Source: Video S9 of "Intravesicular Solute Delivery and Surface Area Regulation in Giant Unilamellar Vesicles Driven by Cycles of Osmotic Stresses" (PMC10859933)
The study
The authors make giant unilamellar vesicles (GUVs), cell-free lipid membrane compartments with no proteins, filled with 100 mM sucrose. They expose them to a two-step osmotic cycle and film the membranes: Step 1 is a hypertonic bath (140 mM glucose), Step 2 a hypotonic bath (about 60 mM).

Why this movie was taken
It tests a membrane of mixed composition: 32 mol % POPC, 32 % cholesterol, 32 % sphingomyelin, plus two fluorescent lipids. Red is Rho-DOPE, which prefers liquid-disordered membrane; blue is NBD-PE, which prefers liquid-ordered membrane. Both label membrane, not the solution. Single merged panel, spinning disc confocal, 60x. The clock reads 00:00 to 18:07, taken as min:s; time zero appears to be the onset of Step 2, although the figure legend mentions only hypertonic stress. The scale bar is 10 µm in the matching figure, presumably the same here.

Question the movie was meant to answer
Do the shape of the vesicle membranes and the distribution of the two lipid probes change over time during the osmotic treatment, and if so, where and when?

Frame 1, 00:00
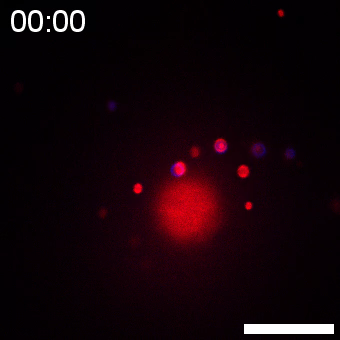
These are protein-free compartments, lipid bilayers enclosing sucrose, so their behaviour comes only from water flow, membrane mechanics and lipid mixing. Water crosses the bilayer far faster than sugar, but the membrane stretches only a few percent before it ruptures. A hypertonic bath draws water out and leaves excess membrane, which can fluctuate, bud or fold inward; a hypotonic bath drives water in, using up that excess and raising tension. Sphingomyelin and cholesterol pack into liquid-ordered membrane, POPC favours the disordered phase, and mixtures like this can separate into both. The experiment asks whether osmotic cycling reshapes these membranes and re-sorts the lipids.

If time zero is the onset of Step 2, the vesicles have already been through the hypertonic bath and should be about to take up water. One large body, about 7 µm across, carries Rho-DOPE as a diffuse disc with no rim, probably a vesicle cap outside the focal plane. Around it lie compartments of roughly 1–2 µm, some rich in Rho-DOPE, some mainly NBD-PE, and two carrying both, one with a nested core. This heterogeneity suggests different lipid make-up between membranes, but the lopsided NBD-PE crescent could reflect movement between channel exposures, so it does not establish a domain. Whether the small bodies are attached to the large one is unclear.

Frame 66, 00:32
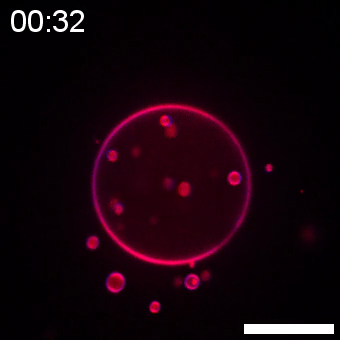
The large vesicle is a single, nearly spherical membrane holding smaller vesicles in its lumen. Its apparent size depends on where the focus cuts it: the disc at 00:00 is the cap, sharp slices at 00:02 and 00:08 are about 18.6 and 19.1 µm across, and the steady 17 µm outline from 00:12 has a broader rim, so it lies off the equator. Water could not enter and leave that fast, so this is not swelling and shrinking. The smooth, round outline suggests a membrane with little visible slack, but net water uptake is not evident yet.

Several small vesicles shift within the lumen over seconds, consistent with Brownian motion. They could be products of inward folding during the hypertonic step, but their formation was not filmed. A tiny body touches the lower rim at 00:32; a bud and a passing vesicle look alike here.

Both probes follow the whole rim without sharp boundaries. Rho-DOPE's relative dominance at two opposite poles holds steady and may reflect probe orientation, so it is not evidence of domains. Most small vesicles now show both probes, weakening my earlier suggestion of different compositions.

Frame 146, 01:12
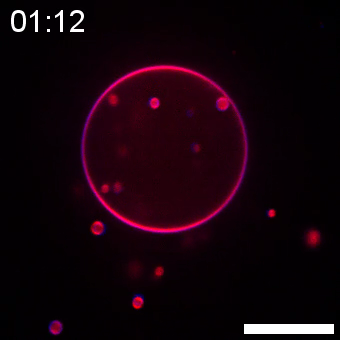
The large vesicle is not measurably taking up water yet. Its sharpest slice in this interval, at 01:02, is about 19.0 µm across, matching 19.1 µm at 00:08. The smaller outlines come from the focus leaving the equator, right to the cap at 00:58, where only a small Rho-DOPE disc remains; the present 18.3 µm slice is slightly off the equator again. The membrane stays round and shows no visible undulations, suggesting little slack, though tension is not measured.

The tiny body at the lower rim reappears at the same site at 00:46 and 01:00, which favours attachment over chance passage. It is absent from equatorial slices, so its loss now does not show detachment. Whether it is a bud or a docked vesicle remains open.

Inner vesicles keep wandering and change neighbours, consistent with free diffusion. NBD-PE lies outside Rho-DOPE in some slices and inside at 01:00, as expected if focus shifts between channel exposures; lipid sorting is not shown.

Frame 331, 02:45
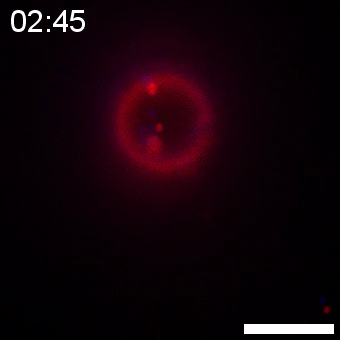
The large vesicle shows no measurable swelling. Its diameter climbs slowly from about 18.3 µm at 01:12 to 19.1 µm at 02:01, but it was already 19.1 µm at 00:08 and 19.0 µm at 01:02, so the climb is the focus settling back on the equator. Any real growth is about 1% or less. A taut sphere has little area to spare, so either water flow is close to balance or what enters soon leaves again; neither is measured here.

The later fall to 11 µm is very unlikely to be shrinkage. It would cost about 80% of the volume in the 6 s after an almost full-width slice at 02:39, yet the rim stays round and simply broadens and fades, as a tilted membrane near the cap does.

When in focus, Rho-DOPE and NBD-PE overlap along the rim without sharp domain edges. The separate inner NBD-PE ring at 02:31 fits focus moving between exposures, not sorting. Inner vesicles keep rearranging; no budding, fusion or rupture is visible.

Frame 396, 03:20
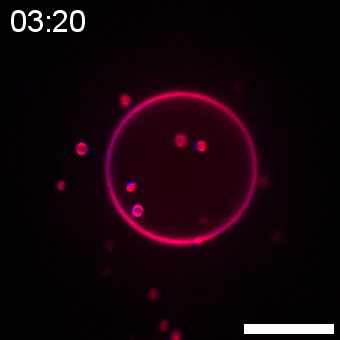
The large vesicle is holding its volume rather than swelling visibly. After the 11 µm slice at 02:45, it widens as its rim sharpens, reaching about 19.2 µm at 03:08 and 19.3 µm at 03:14, the same as at 02:01. This recovery confirms that the earlier fall was a change of focal plane, and so is the present drop to about 16.5 µm with a thicker rim. Either water flow is near balance or any uptake is too small to measure.

Fewer vesicles lie in the lumen now and more lie outside, but the rim stays unbroken and the plane has shifted, so expulsion is not shown. A small body again sits on the lower rim, though its identity with the earlier one is uncertain.

Rho-DOPE still dominates the same two poles. One inner vesicle looks split, with NBD-PE on one side and Rho-DOPE on the other. Such splitting has been rare so far: nearly all inner vesicles have carried both probes around the same ring, so movement between exposures is usually small. A first domain is therefore possible, but one vesicle in one slice does not prove it.

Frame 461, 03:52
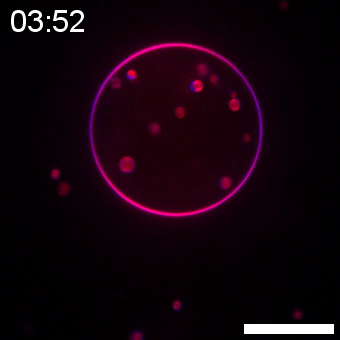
The large vesicle is still holding its volume. Its outline widens from 16.5 µm to about 19.2 µm by 03:42 and stays near 19 µm, with the rim thinning and sharpening, so the plane has returned to the equator. Real growth on that scale would need roughly a third more membrane area, far beyond stretching, and the size only matches the earlier 19.3 µm. The smooth circle still suggests little visible slack.

About ten small vesicles now occupy the lumen, up from four or five. No inward fold or neck appears on the rim, so they probably drifted into the plane, which further weakens expulsion. An outer vesicle touches the rim at 03:30 but is gone from that site by 03:36, showing neither fusion nor lasting attachment in view.

At 03:46 some inner vesicles show mainly NBD-PE and others mainly Rho-DOPE; by 03:52 most show both, so the focus moved between exposures there. One small inner vesicle at 03:38 is different: it carries NBD-PE on one half and Rho-DOPE on the other within a single outline, which may be an early domain. On the large rim, NBD-PE remains relatively stronger along the same flanks, grading smoothly into Rho-DOPE-dominated poles, without domain edges.

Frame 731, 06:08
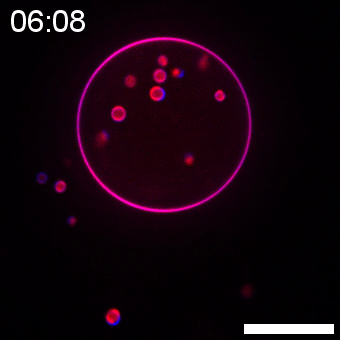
Some small inner vesicles are starting to demix while the large membrane around them stays mixed. From about 05:00 roughly a third of the inner vesicles seen sharply carry NBD-PE as a crescent on one side and Rho-DOPE on the other, against almost none in the first three minutes. At 05:41 and near 05:50 the halves point different ways and fit together inside one round outline. Movement between exposures would instead give two complete, shifted rings, so ordered and disordered lipid have probably separated there. Other inner vesicles, including several of the larger ones, still carry both probes all round.

The large vesicle remains a closed sphere of nearly constant volume, 19.4 µm now against 19.2 µm at 03:52. The broad-rimmed outline of about 15 µm at 05:45 is another off-equator slice; the lumen looks empty there, yet about ten inner vesicles are visible at 06:08. The vesicle shifts by about 11 µm between 04:39 and 05:01 with neighbours along the same flank, suggesting shared flow or stage movement. No bud, neck or fusion is visible.

Rho-DOPE's dominance at the poles has weakened, leaving both probes nearly even around the large rim. Lateral diffusion should erase composition gradients in a fluid single-phase membrane within minutes, so the earlier pattern probably came largely from probe orientation.

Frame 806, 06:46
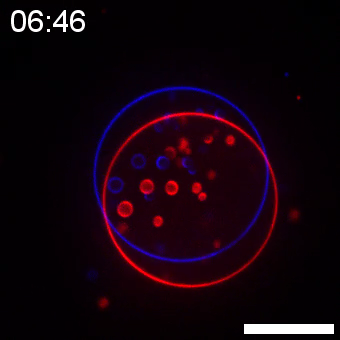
The large vesicle's two probes have not separated into different membranes; the whole vesicle moved between the two exposures. At 06:46 NBD-PE and Rho-DOPE trace equal circles of about 19.3 µm, offset by roughly 3 µm, and the inner and outside vesicles that can be paired show nearly the same offset. Such a shared shift points to stage movement or bulk flow, not lipid sorting or division. The inner vesicles keep their arrangement during it, as contents of a closed lumen would.

The accident is informative because each probe can now be read alone. On the large membrane both follow the entire circumference without gaps, only shading gradually, so micrometre-scale domains are unlikely in this slice, though smaller ones would be invisible. The inner vesicles differ among themselves: the largest show NBD-PE as a complete ring, but some others show it only as a crescent. Motion can displace a ring but cannot remove part of it, so these vesicles probably are demixed already.

Volume still appears constant: after a broad-rimmed 15 µm off-equator slice at 06:22, the diameter returns to 19.3 µm by 06:34. Neither budding nor rupture is visible.

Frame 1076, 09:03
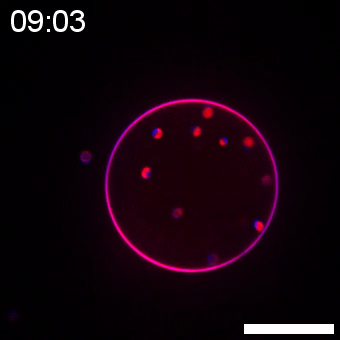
Demixing is spreading among the inner vesicles, while the large membrane stays mixed. By about 08:00–09:00 more than half of the inner vesicles seen sharply carry separate NBD-PE and Rho-DOPE caps, facing different directions as freely tumbling bodies would. Most vesicles outside still show both probes all round. Something about the lumen, or about staying in view and in the light, may therefore matter; the movie does not say which.

The large vesicle remains a closed sphere at about 19.2 µm, matching 19.3 µm at 06:46. The broader-rimmed 18.3 µm outlines at 07:55 and 08:17 are off-equator slices, and full width returns by 08:41. A taut membrane of this size can hold back only a few millimolar of imbalance before it tears, so interior and bath are probably close to balance. That need not mean no water entered: in other vesicles of this mixture, repeated swelling and brief pore opening releases solute (PMC4197780), and such pores could be missed here.

Larger vesicles lie against the same flank at 07:08–07:24 and again at 07:53–08:17, but none is in view there at 07:45. The first carries both probes evenly, whereas the later one is two-phased, so they may be different bodies. A small outer vesicle shifts around the perimeter between 07:55 and 08:17, arguing against a fixed bud. On the large rim the two probes again trace one continuous circle, shading gradually without sharp edges.

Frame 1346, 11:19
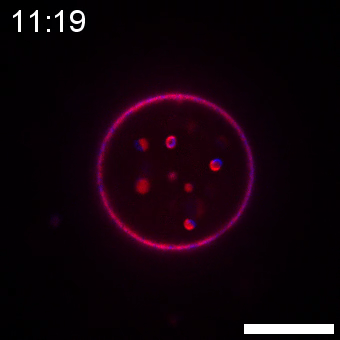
The large vesicle's membrane is starting to demix, several minutes after its inner vesicles. Until about 11:00 the two probes match point for point around the rim. By 11:19 that match is lost: a fine speckle appears in which NBD-PE tends to be strong where Rho-DOPE is weak. Earlier off-equator slices with similarly broad rims stayed smooth, so dim signal does not explain it; small ordered domains, near the limit of resolution, probably do. The cap at 10:57 fits this timing: Rho-DOPE fills it without visible gaps, whereas liquid-ordered domains would normally exclude it.

Volume is unchanged. Sharp slices measure 18.8–19.4 µm, the 6 µm disc at 10:57 is the cap, and the broad-rimmed 17 µm outline now is another off-equator slice. Demixing therefore begins without visible swelling.

About three-quarters of the inner vesicles now carry two unlike caps, while most outside vesicles still carry both probes all round. Several inner vesicles keep roughly their arrangement between 09:48 and 10:10, although free diffusion should carry 1 µm bodies several micrometres in 22 s. If they are the same vesicles, hidden tethers or mutual adhesion may restrain some. By 10:34 that group is no longer visible. No bud, neck or rupture is visible.

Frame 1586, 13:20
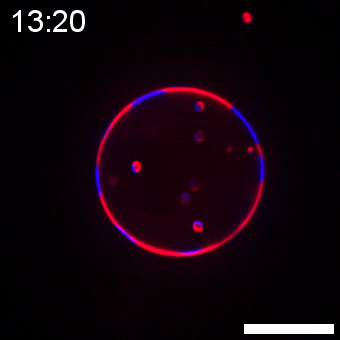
The large vesicle's membrane is demixing into two coexisting phases, and the domains are coarsening by merging. At 11:39 short patches of NBD-PE interrupt the Rho-DOPE rim; they become longer and fewer by 12:20. One merger is visible on the upper right flank: at 12:44 two NBD-PE arcs of about 2.6 and 3 µm are separated by a Rho-DOPE strip of about 1 µm, which fills in between 12:46 and 12:50 to leave one arc of about 5.7 µm. The lengths add up and the focal plane barely changes, as when two fluid domains touch and fuse. Coalescence of domains has been filmed in this mixture before (PMC4197780). Line tension drives it, because one larger domain has less boundary. By 13:20 about six sharp-edged arcs remain, the longest roughly 5 µm in this slice. Where NBD-PE is strong Rho-DOPE is nearly absent, as expected for liquid-ordered domains in disordered membrane.

Diameter stays near 19 µm in sharp slices, so no swelling accompanies demixing. Tension can rise with little stretch, and in other GUVs of this composition hypotonic tension promotes separation (PMC4197780); cooling or light-induced lipid oxidation are alternatives. The domains stay flush with the sphere, without budding. Inner vesicles mostly remain two-phased, as they were before the large membrane followed.

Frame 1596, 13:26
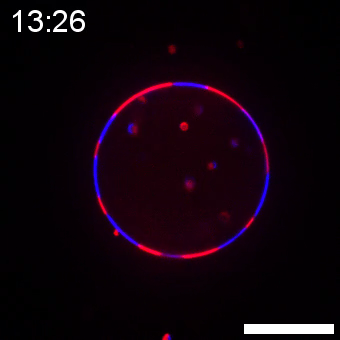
The membrane remains demixed, and this interval mainly reveals a different part of its domain pattern rather than new phase change. The upper NBD-PE arcs persist from 13:20 to 13:24, as stable liquid-ordered domains would. The pattern then changes in about 2 s as the outline goes from roughly 18 to 19.5 µm, so a shift to the equator, perhaps with some rotation, is likelier than sudden nucleation. That slice carries about eight NBD-PE arcs, up to 5 µm long and covering about half the circumference, against six and a third at 13:20.

Arc number therefore depends on the plane, so counts alone do not measure coarsening; the lengthening from speckle and the merger at 12:46–12:50 are better evidence.

The diameter matches earlier equatorial values within error, so swelling is not shown. The domains follow one smooth circle, consistent with tension resisting budding. A tiny Rho-DOPE-rich body touches the outside of an NBD-PE domain, but no neck is visible, and it may simply be docked or passing.

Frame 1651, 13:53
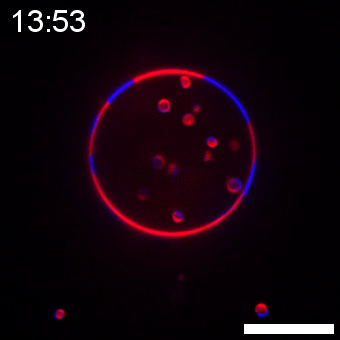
The large vesicle stays demixed, its phases now apparently changing slowly. Its sharp-edged domains persist for at least 23 s: the top Rho-DOPE arc and its flanking NBD-PE arcs remain from 13:30 to 13:53. The longer NBD-PE arc, about 7 µm on the upper right flank, is probably the domain formed by the merger at 12:46–12:50. The jump from about 19.4 to 18.6 µm by 13:30 came with a new pattern and then held steady, so a slice nearly 3 µm off-equator is likelier than shrinkage, though pore opening with solute loss is not excluded. NBD-PE's fall to a third of the outline therefore need not mean lost ordered membrane. A Rho-DOPE gap between two left-flank arcs narrows by 13:40, then widens without their merging, as drifting domains would behave.

Most inner vesicles carry complementary Rho-DOPE and NBD-PE halves within one outline, where motion would give two offset rings. They probably have one domain per phase, the least boundary possible, so their coarsening is complete. Their changing orientations fit tumbling. Two touch at 13:49 without visible fusion.

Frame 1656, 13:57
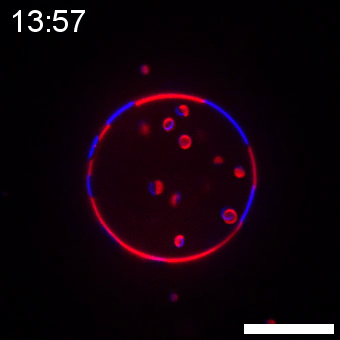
The demixed state holds, and the difference between the large and small vesicles fits thermal rotation. The large membrane keeps its top Rho-DOPE arc and flanking NBD-PE arcs almost unchanged, while inner vesicles with two unlike halves turn between frames about 2 s apart. In water, a 1.5 µm vesicle should reorient in roughly a second or two, but a 19 µm one needs tens of minutes. This makes thermal rotation an unlikely contributor to the sudden pattern change I described at 13:26; refocusing or flow fits better.

The large vesicle, contents and outside neighbours shift together by nearly 3 µm after 13:55, as flow or stage movement would produce, so small probe offsets are not sorting. Neighbouring inner vesicles nevertheless show NBD-PE on opposite sides, strengthening real domains there.

Faint NBD-PE patches come and go along the lower rim, probably small ordered domains crossing the plane. Diameter stays near 18.5 µm, without visible swelling, budding or domain merging.

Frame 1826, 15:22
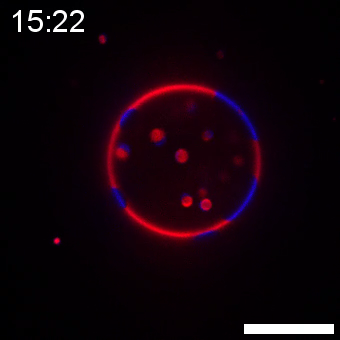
The large vesicle stays demixed without an obvious further loss of domains. Its upper Rho-DOPE arc and the NBD-PE arcs beside it persist from 13:57 to 14:53. On the lower rim a small NBD-PE patch also lasts, creeping about 1 µm toward the right flank between 14:19 and 14:47, as a fluid domain would. The ordered arc on the right flank slips out of this slice by about 14:40, but an arc appears on the same flank in the deeper slice from about 14:56, so that domain more likely drifted to another height than dissolved.

The fall from about 18.6 to 17 µm comes with a thicker rim, as expected more than 4 µm off the equator. At 15:07 that slice shows Rho-DOPE unbroken along the left side, and by 15:22 two small ordered arcs interrupt it. This suggests a connected disordered phase holding separate ordered islands; remixing and new nucleation are less likely.

The inner vesicles keep complementary halves in varied orientations. They have coarsened further because they began earlier and are smaller, whereas on the large vesicle micrometre-sized domains must drift several micrometres to meet, taking minutes; slight bulging could also make them repel. Some inner vesicles touch at 14:39 and 14:53, but no fusion, domain merger or budding is visible.

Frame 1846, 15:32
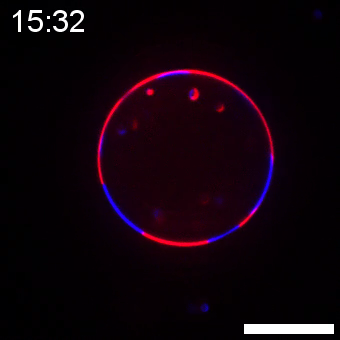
The large vesicle is holding both its volume and its domain pattern, while the focal plane sweeps through it and samples both hemispheres. Its outline widens from 17 to 19.4 µm by 15:26, narrows to about 14 µm by 15:30, then returns to 19.4 µm within two seconds, far too fast for water exchange. Full width also rules out lasting shrinkage at 13:30, which I had left open as possible solute loss.

The same lower-flank ordered arcs return with the same plane at 15:26 and 15:32, whereas intervening slices show other arcs. Liquid-ordered domains therefore persist in both hemispheres, supporting refocusing as the cause of the 13:26 pattern jump.

The equator now carries about five or six NBD-PE arcs, the longest near 7 µm, against eight up to 5 µm at 13:26. This probably reflects slow coarsening, but small differences in plane matter and no merger is seen. The overlapping probes at the top probably mark a domain grazed at its edge. Inner vesicles remain two-phased.

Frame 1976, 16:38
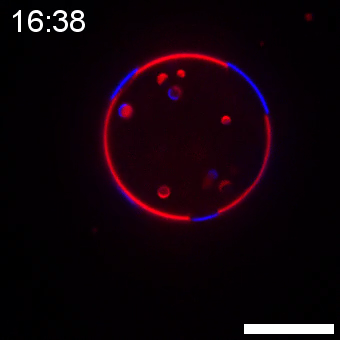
The large vesicle's ordered domains persist, with no clear further coarsening, as the focal plane alternates between hemispheres. Its outline stays near 19.2 µm until 16:06, then measures about 18.5 µm; this is probably another off-equator slice, not shrinkage. The arc pattern of 15:32 largely returns at 16:06, while 16:38 resembles 15:44, so these abrupt changes need no mergers. The present Rho-DOPE arc flanked by two NBD-PE arcs, the longer still near 7 µm, also matches the slice described at 13:53, suggesting minutes-long domain survival and little rotation. Faint NBD-PE just outside the lower-left rim fits an ordered domain lying nearer the equator.

An outside vesicle at 16:16 also shows complementary halves, as inner ones do, although most outside vesicles have stayed mixed. Constant size does not settle the cause. If the large vesicle had swelled and leaked through brief pores, its lumen could have been diluted at the same diameter, putting inner vesicles that still hold concentrated sugar under tension. Light-driven lipid oxidation is the rival: inner vesicles stay in the illuminated field, while outside ones drift in and out. No budding or fusion is visible.

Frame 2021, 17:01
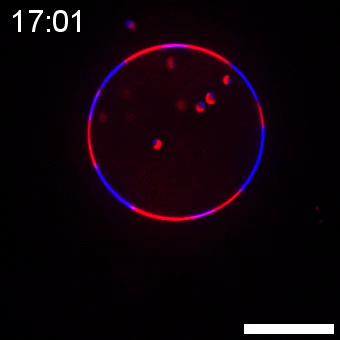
The large vesicle's disordered phase surrounds separate ordered islands, which the cap shows face-on at 16:57. A Rho-DOPE-rich centre is flanked by three NBD-PE domains whose edges bow smoothly toward it, and Rho-DOPE continues between them. This supports the connected phase I inferred at 15:22. The rounded edges suggest fluid domains shaped by line tension, the energy cost of their boundary. The cap at 10:57, before clear demixing, had no such islands, although it may have been a different cap.

At 17:01 the equator is back at about 19.4 µm, so volume is still unchanged. It carries about seven NBD-PE arcs, the longest about 7.5 µm, covering roughly half the rim. This count does not support the continued coarsening I suggested at 15:32. Where the probes overlap, the exposures probably caught a domain edge at slightly different heights.

A tiny Rho-DOPE-rich body touches the outer rim at 16:53 and is not seen there at 17:01; docking or passing fits, and no neck is visible. Inner vesicles remain two-phased.

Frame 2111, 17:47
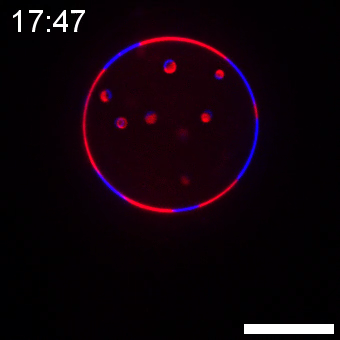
The large vesicle stays demixed at about 19.3 µm, and its domains can now be seen drifting separately along the membrane. From 17:09 to 17:47 the upper-left NBD-PE arc creeps nearly 2 µm toward the top while keeping its length of about 5 µm. The Rho-DOPE arc above it shifts the same way, and the upper end of the upper right-flank NBD-PE arc recedes by about 1.5 µm. The bottom arc stays in place apart from lengthening. Unequal motion argues against rigid rotation and suggests fluid, ordered islands diffusing through disordered lipid. The Rho-DOPE strip between the two right-flank arcs narrows from about 2.6 to 1.6 µm, mainly because the lower arc extends upward. The two do not merge, and a slight height change cutting their edges differently could contribute.

The other changes fit such a change in plane. The faint upper NBD-PE arc disappears by 17:09 as the pattern shifts, whereas the bottom arc lengthens slowly to about 3 µm. Five arcs instead of seven is therefore not evidence of coarsening; my 17:01 count included domains grazed at their edges.

Inner vesicles keep their unlike halves while tumbling and changing neighbours. Some overlap at 17:39, but fusion is not evident, nor is any budding from the large membrane.

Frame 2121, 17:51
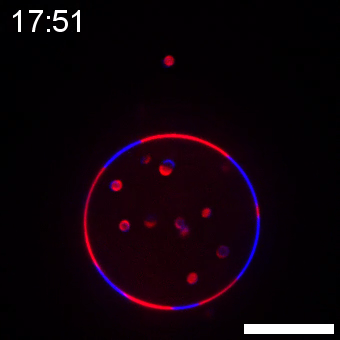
The demixed vesicle is being carried bodily, with no visible effect on its phase pattern or volume. It travels about 11 µm between 17:47 and 17:51, and an outside vesicle that appears at 17:49 moves with it at a nearly constant distance of about 8 µm, so bulk flow or stage movement is the likely cause. The membrane stays circular at about 19.3 µm, and its five NBD-PE arcs keep their order and orientation, showing no measurable rotation.

The Rho-DOPE strip between the right-flank ordered domains may narrow slightly further, from about 1.6 to 1.3 µm, but this is close to measurement error and they remain separate. A faint Rho-DOPE spot interrupting the upper-left ordered arc disappears by 17:51. Two ordered domains could have merged there, but a tiny change of plane would look the same.

The largest inner vesicle keeps its Rho-DOPE half and NBD-PE cap. Two inner vesicles touch near the centre without visible fusion; no budding is visible.

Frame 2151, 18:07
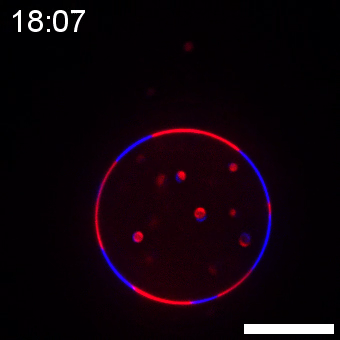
The large vesicle ends the recording as a closed, demixed sphere, with unchanged size and domains that still seem to creep within its fluid membrane. Its diameter is about 19.3 µm and all five NBD-PE arcs persist. Relative to the upper-left arc, which stays put, the bottom ordered arc drifts roughly 0.8 µm toward the right flank. The lower-left arc lengthens from about 4.4 to 5.6 µm at its upper end; a slightly different plane could explain this, and faint NBD-PE farther up the left rim suggests another domain grazed at its edge. The right-flank Rho-DOPE strip stays near 1.3 µm, so its narrowing has not continued toward a merger.

Inner vesicles tumble and wander in and out of focus, most still with unlike halves, without visible fusion.

Overall, the main change is lipid reorganisation, in two stages: inner vesicles demix one after another from about 04:00–05:00, and the large membrane follows from about 11:10, coarsening until about 13:20. There is no lasting change in shape and no measurable swelling. The movie alone cannot say whether tension, cooling or light-driven oxidation caused it.

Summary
This vesicle is a protein-free bilayer, so water flow, membrane mechanics and lipid mixing determine its behaviour. The large vesicle, about 19 µm across with smaller vesicles in its lumen, stayed round and kept its size within about 1% throughout. Apparent shrinking and swelling were focus changes: the 00:00 disc was its cap. Demixing came in two stages. Small inner vesicles went first: from about 04:00–05:00 a growing share carried NBD-PE and Rho-DOPE on unlike halves, over half by 08:00–09:00 and about three-quarters by 10:30. The large membrane kept both probes mixed until about 11:00. Fine speckle by 11:19 became short NBD-PE patches by 11:39 and sharp-edged arcs by 13:20, while Rho-DOPE left those regions. This is phase separation: sphingomyelin and cholesterol probably packed into liquid-ordered islands surrounded by POPC-rich disordered membrane. The domains grew by merging; one merger is visible at 12:46–12:50. From about 13:30 they persisted with slow local drift and no clear further coarsening. At 18:07 five ordered arcs cover somewhat under half the equator. No budding, vesicle fusion or rupture was visible.

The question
The movie answers partly. Probe distribution clearly changes, in two places at two times. In the inner vesicles, split images rise from about 2% in the first three minutes to about a third at 05:00–07:00 and three-quarters or more from about 10:00. The early vesicles show that motion between exposures is a minor confounder. Most vesicles outside stay mixed, with some exceptions. In the large membrane the probes become complementary between about 11:10 and 13:20 and stay so at 15:32 and 18:07. Its shape does not lastingly change: it remains a sphere of about 19 µm, without visible folds or buds. Step 1 is not shown if time zero is Step 2, so any hypertonic reshaping is missed. One large vesicle without controls cannot show that osmotic treatment caused the demixing.

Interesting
First, the large vesicle demixed about 11 minutes after time zero without measurable swelling. If its lumen had matched 140 mM, diluting it to 60 mM by swelling alone would require about one-third more diameter. It may instead have swelled and leaked through brief pores, as other vesicles of this mixture do (PMC4197780), or met a smaller step. In that work domains came and went in cycles as tension rose and fell; here, once formed, they stayed. I am confident of the constant size, not of the cause. A lumen dye and tension measurements would test leakage.

Second, inner vesicles demixed minutes before the membrane enclosing them, while most vesicles outside stayed mixed. Tension could explain this if the lumen was diluted by leakage while the inner vesicles kept concentrated sugar. Light is the rival: inner vesicles stay in the illuminated field, outside ones drift through, and light-driven oxidation can alter phase separation (PMC10223986). The study's photobleaching movie shows Rho-DOPE-rich patches soon after the bleach, which fits light but is not a clean control. I am confident of the order, not of the reason. Movies at different light doses, with isotonic and temperature-controlled comparisons, would separate these.

Third, domains merged readily at 12:46, yet two right-flank domains about 1.3 µm apart at 18:07 did not merge. Slow drift may suffice; in other vesicles slack membrane lets domains bulge and repel (PMC11358708), though this one looks taut. Confidence is low. Fast three-dimensional tracking at different tensions would test it.

